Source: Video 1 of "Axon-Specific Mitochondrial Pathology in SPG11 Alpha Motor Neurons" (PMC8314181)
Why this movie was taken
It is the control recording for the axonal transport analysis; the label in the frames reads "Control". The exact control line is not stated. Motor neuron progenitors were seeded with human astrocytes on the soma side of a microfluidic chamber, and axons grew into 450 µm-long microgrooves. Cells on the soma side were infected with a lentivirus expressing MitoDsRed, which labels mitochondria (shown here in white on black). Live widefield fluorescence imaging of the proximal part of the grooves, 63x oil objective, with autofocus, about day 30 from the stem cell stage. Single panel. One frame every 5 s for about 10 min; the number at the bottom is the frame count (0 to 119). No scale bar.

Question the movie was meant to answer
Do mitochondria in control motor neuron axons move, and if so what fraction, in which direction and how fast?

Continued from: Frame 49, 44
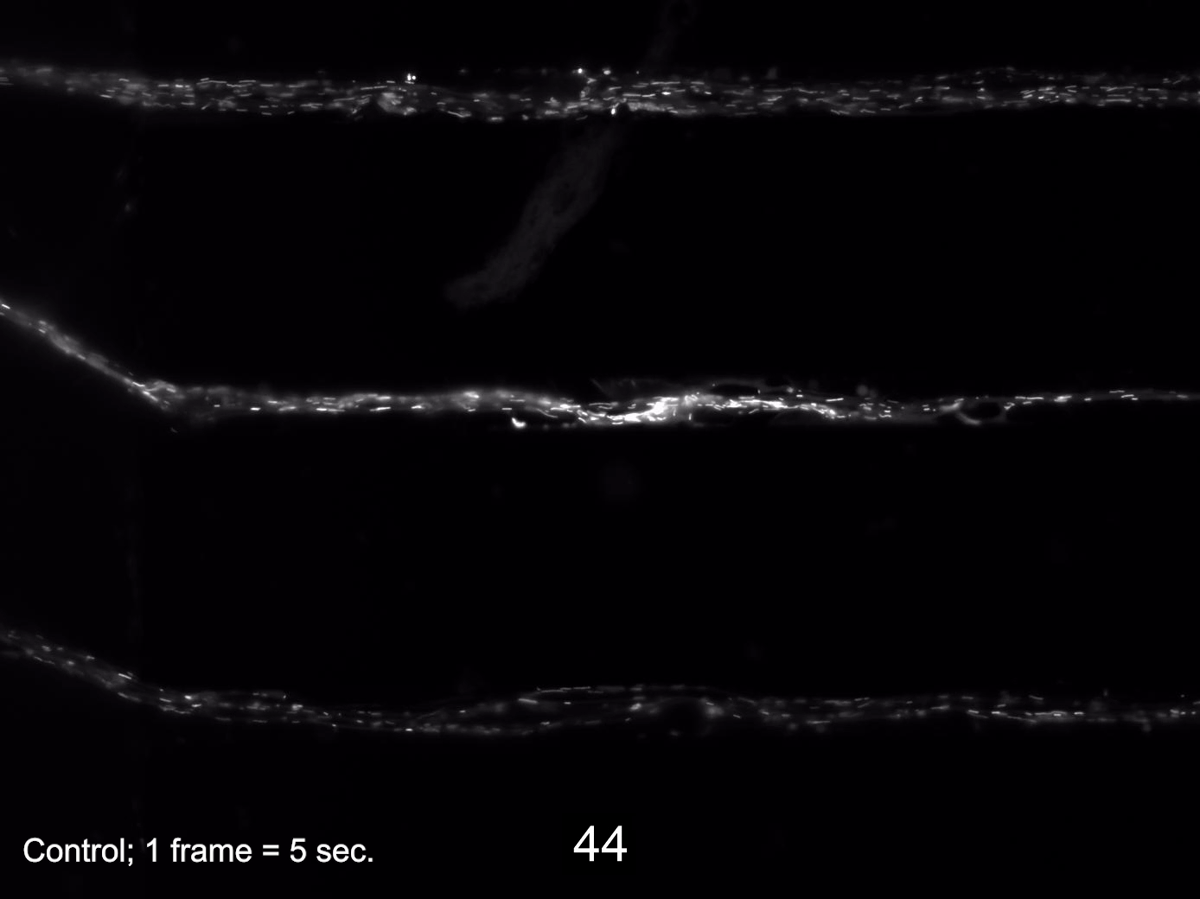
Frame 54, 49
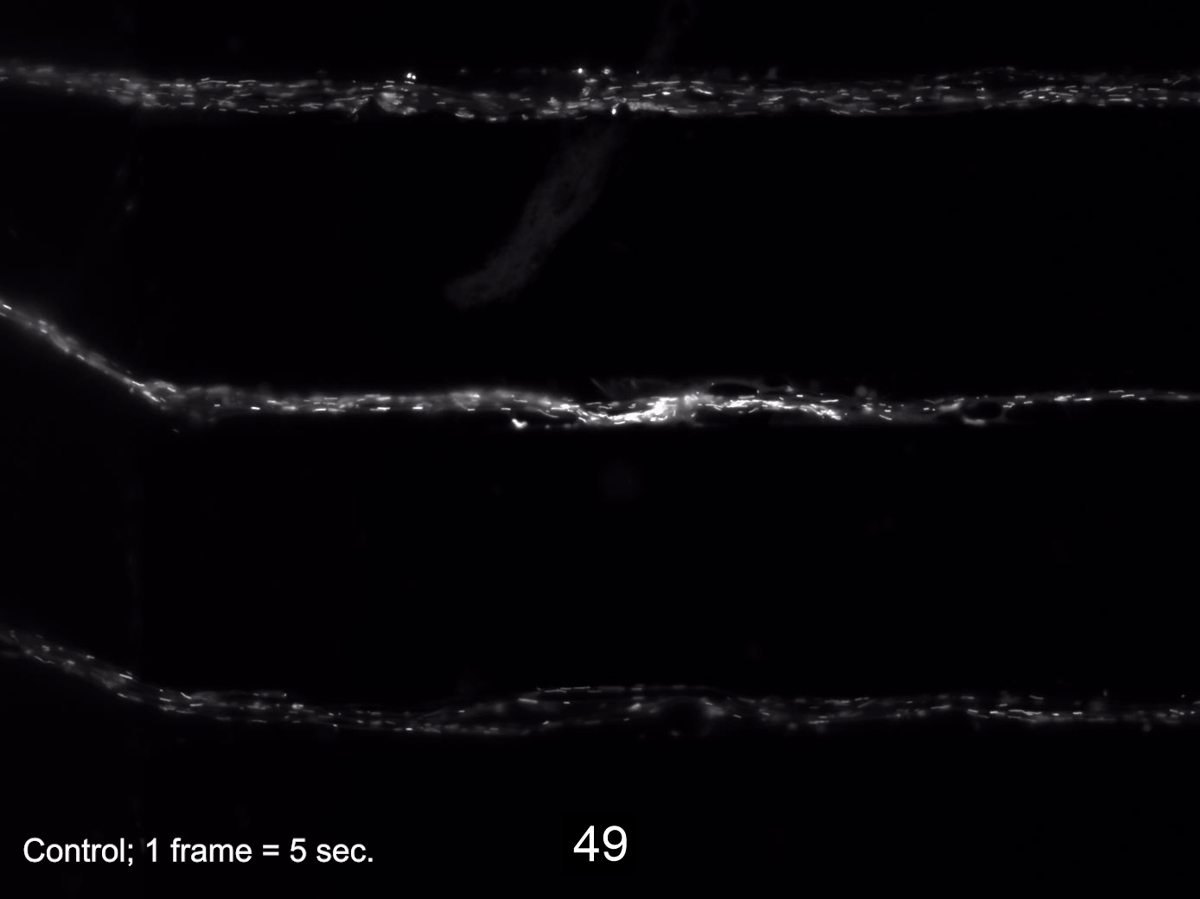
The thin stretch beyond the small loop gives the cleanest view of transport, because its mitochondria lie nearly in single file. The rod that crossed the loop overtakes a resident pair at about clock 46 and moves on outward by clock 49, while the pair stays. Its average, very roughly 0.1-0.3 µm/s including slow stretches, is what alternating runs and pauses would give. It is elongated as it moves, as expected of a mitochondrion pulled along a microtubule in a narrow axon.

In the lowest bundle, the rod that had travelled the strand slows by clock 48 and is lost among its neighbours. In the top bundle, the one that entered from the soma end keeps running outward. Around these movers, the top-bundle landmarks, dense patch and most strand rods have kept their places for about 245 s. The slanted group and lower-arm mitochondrion at the loop also hold, so this interval shows docked and motile organelles sharing the same axons.

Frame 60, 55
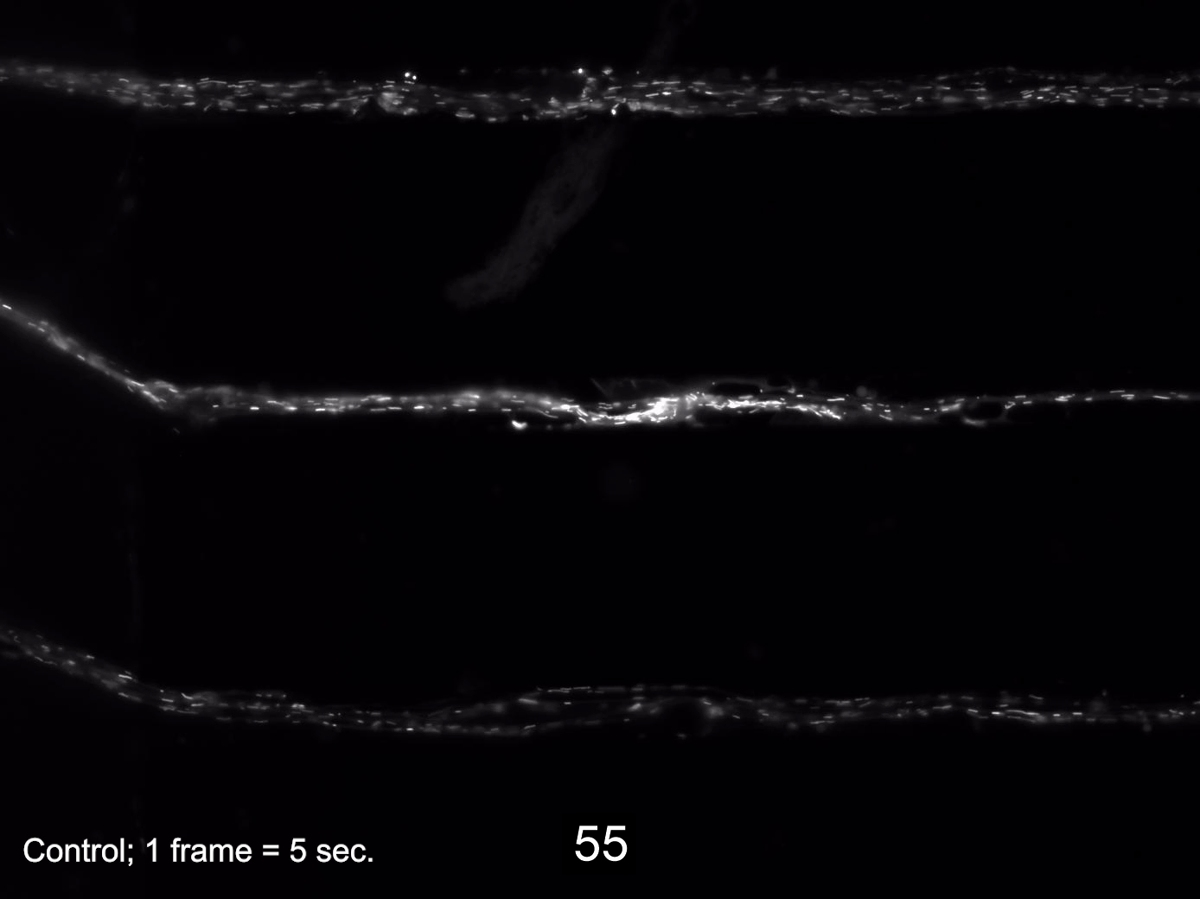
A third kind of behaviour joins docking and running. On the soma side of the middle bundle, well before the dense patch, one short mitochondrion jumps forward and back by about its own length within single 5 s steps, while its neighbours stay still. In other neurons, mitochondria that switch direction rapidly without net progress have been described as in a dynamic pause, attributed to opposing motors [PMC5084152]. Kinesin and dynein pulling in turn could explain it here; a mitochondrion tethered at one end and swinging is another possibility.

Runs continue as well. In the far part of the top bundle a mitochondrion starts a steady inward run, and another crosses the soma-side part outward. Beyond the small loop, the rod that crossed it moves on toward the far edge of the view. The loop's lower-arm mitochondrion stays in place. The compact body beside the dense patch also stays put; it could be a mitochondrial clump or a swollen stretch of axon, but MitoDsRed alone does not decide.

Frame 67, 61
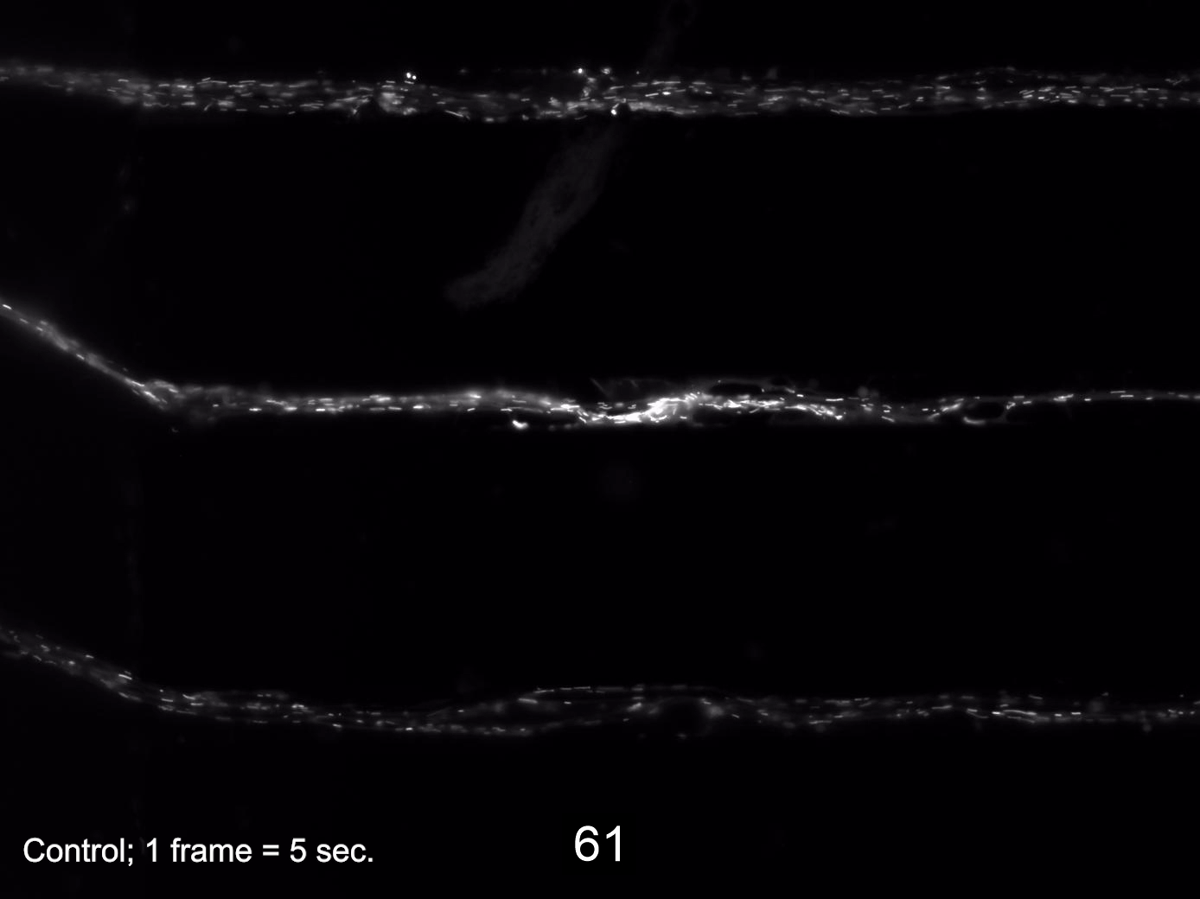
Transport continues in both directions past the halfway point, with most mitochondria still at their sites. The rod that crossed the small loop reaches the far edge of the view by about clock 61, having covered some 25 rod lengths since it appeared on the upper arm. In the top bundle, the outward rod that entered from the soma end also makes further ground and then slows. Inward, a mitochondrion emerges from the dense patch of the middle bundle and heads for the soma side, so that patch is not a barrier to traffic.

On the single-file strand, the long rod at the soma end, which had been lying alongside its neighbours, slides back toward the branch point at about clock 57 and restores the original spacing. The shuttling mitochondrion in the middle bundle keeps alternating. A new rod approaches the near side of the small loop from the dense patch. The lower-arm mitochondrion holds and so behaves as docked.

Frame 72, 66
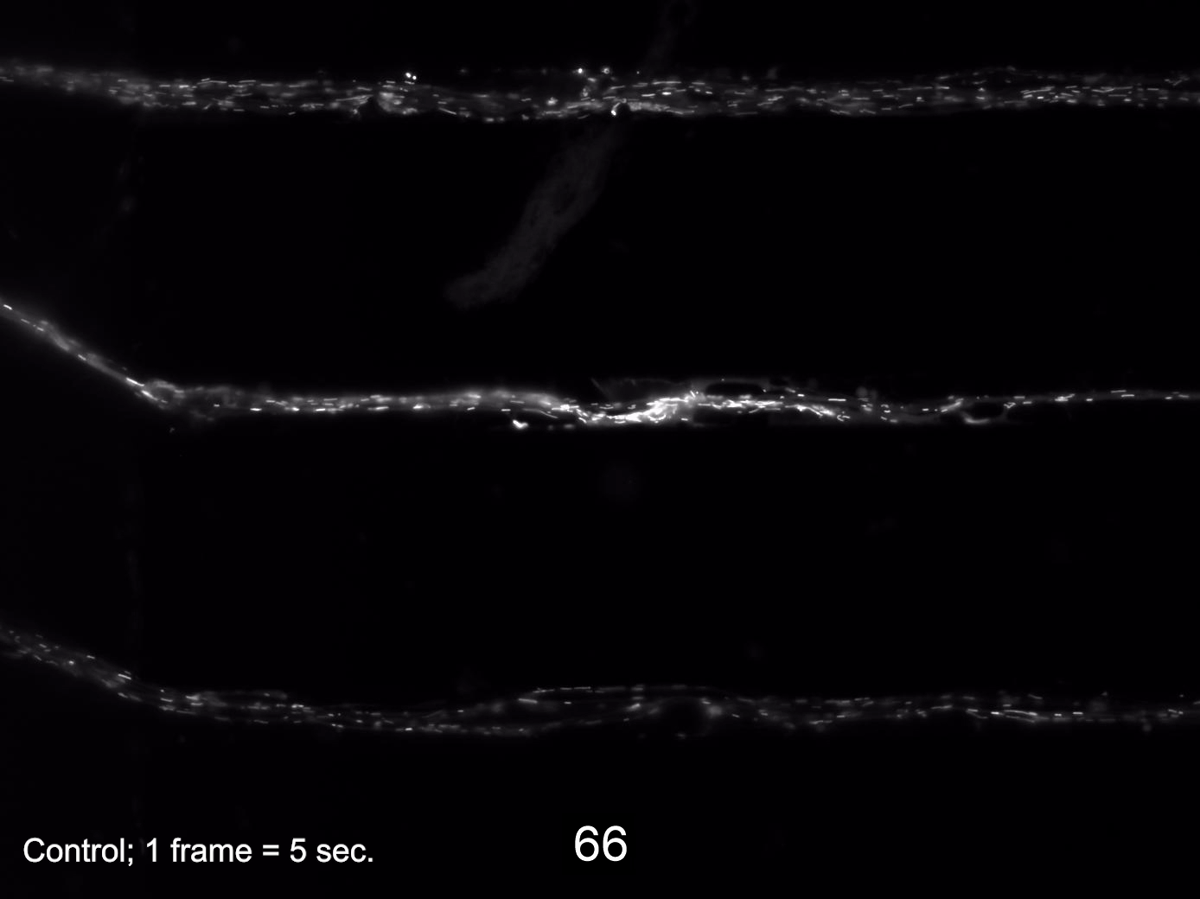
A mitochondrion enters the small loop from the soma side. The rod that had been approaching joins the slanted group by clock 63 to 64, and at clock 65 a bright bridge extends from that group down the near end of the lower arm, as if the same or a neighbouring mitochondrion has turned into this branch. Earlier traffic took the upper arm, so both arms appear to carry traffic. The resident lower-arm mitochondrion does not leave; the arriving one meets it, and the overlap is what fills in this side of the rim.

Inward runs are prominent over these 25 s. One mitochondrion crosses the soma-side half of the middle bundle back from the dense patch, one travels inward in the lowest bundle, and the one in the far part of the top bundle slows and stalls. Dynein-driven return therefore occurs in all three grooves, although most mitochondria around these movers stay docked at 330 s.

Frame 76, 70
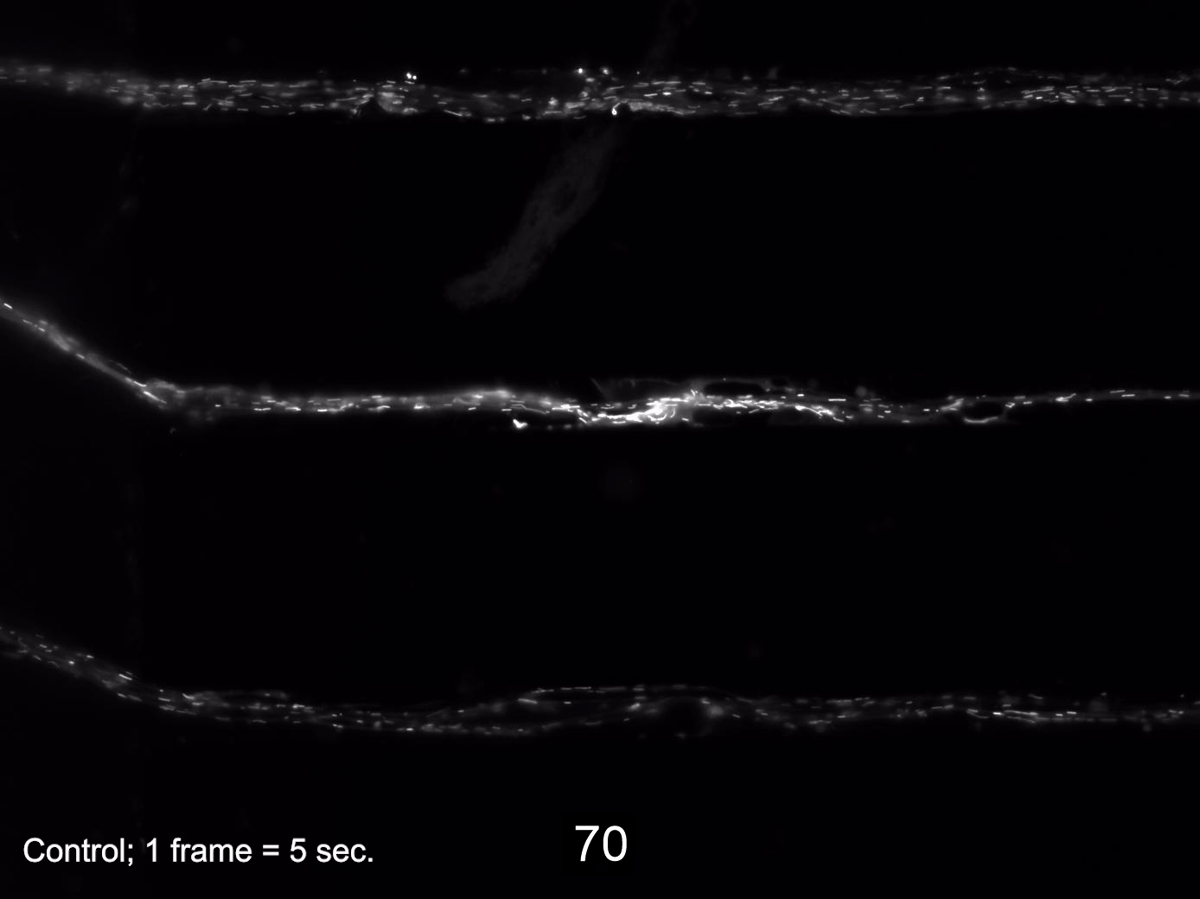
A mitochondrion passes along the loop's lower arm over the resident one. Between clocks 67 and 69 the resident organelle looks thicker and brighter, first near its soma-side end and then along its length, and at clock 70 a second rod emerges ahead of it toward the far junction. The sequence moves one way over 20 s, so it is an outward slide rather than a change of focus. The docked mitochondrion keeps its place throughout, which implies that the branch is wide enough, or contains enough axons, for one mitochondrion to pass another.

On the soma side of the dense patch, the inward-moving mitochondrion from the middle bundle fades into the crowd by about clock 68, and the shuttling rod makes another brief forward jump while bright rods along the bundle's lower edge keep their positions. In the lowest bundle, an inward run ends at about clock 67. The top-bundle landmarks and most strand rods hold at 350 s.

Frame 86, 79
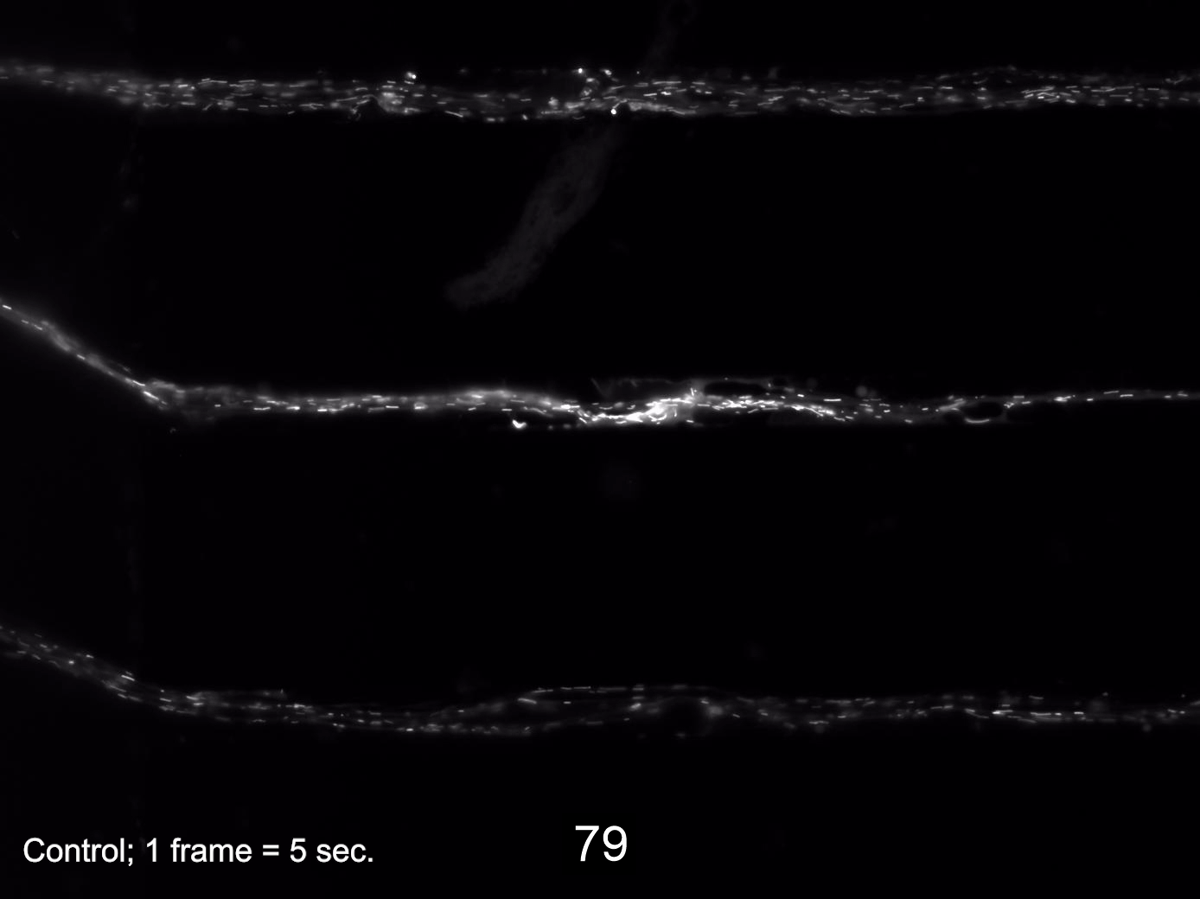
The mitochondrion that crossed the loop's lower arm completes its passage. It separates from the resident rod at clock 73, climbs the short stem at the far side by clock 74, and joins the curved mitochondrion at the junction at clock 75. That one had been there throughout, so the arrival docks beside it or fuses with it; MitoDsRed cannot separate the two. The near-side group changes shape afterwards without a traceable new run.

New runs start elsewhere. In the top bundle, a mitochondrion that had stalled, or one beside it, leaves inward from about clock 74, while another sets off outward in the far part. In the far part of the lowest bundle a bright rod turns back toward the soma side, and at clock 78 a faint, quick one enters from the soma end. The shuttling rod in the middle bundle still alternates. Against this traffic, the strand's docked rods, the dense patch and the compact body persist at 395 s.

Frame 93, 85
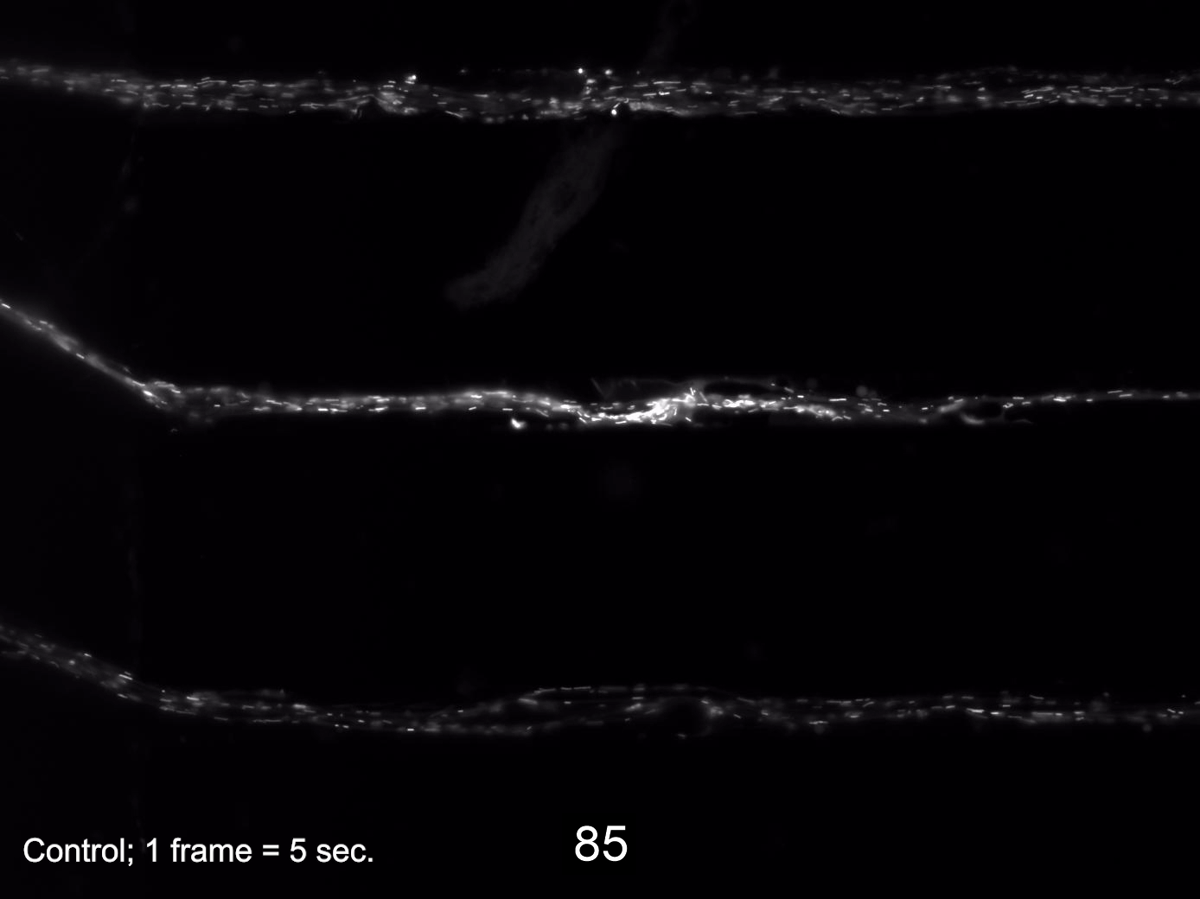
The lowest bundle now carries the quickest transport so far easy to follow. A slender mitochondrion that entered from the soma end runs outward past dozens of docked rods, averaging very roughly 0.5-1 µm/s, close to the steady runs of about 1 µm/s reported in other neurons [PMC5084152]. In the same bundle two others run inward, one of them bright and much slower, so neighbouring axons, or microtubules within one axon, support opposite traffic at different speeds. In the top bundle an inward rod and an outward one also continue.

At the small loop, the resident lower-arm mitochondrion tilts up the near side and back, which could be a short slide along the arm or flexing of the branch. A thin, faint process becomes visible just beyond the lower arm from about clock 83; it is dimmer and more pointed than the rods and could be a small side branch or a mitochondrion out of focus. The docked majority holds at 425 s.

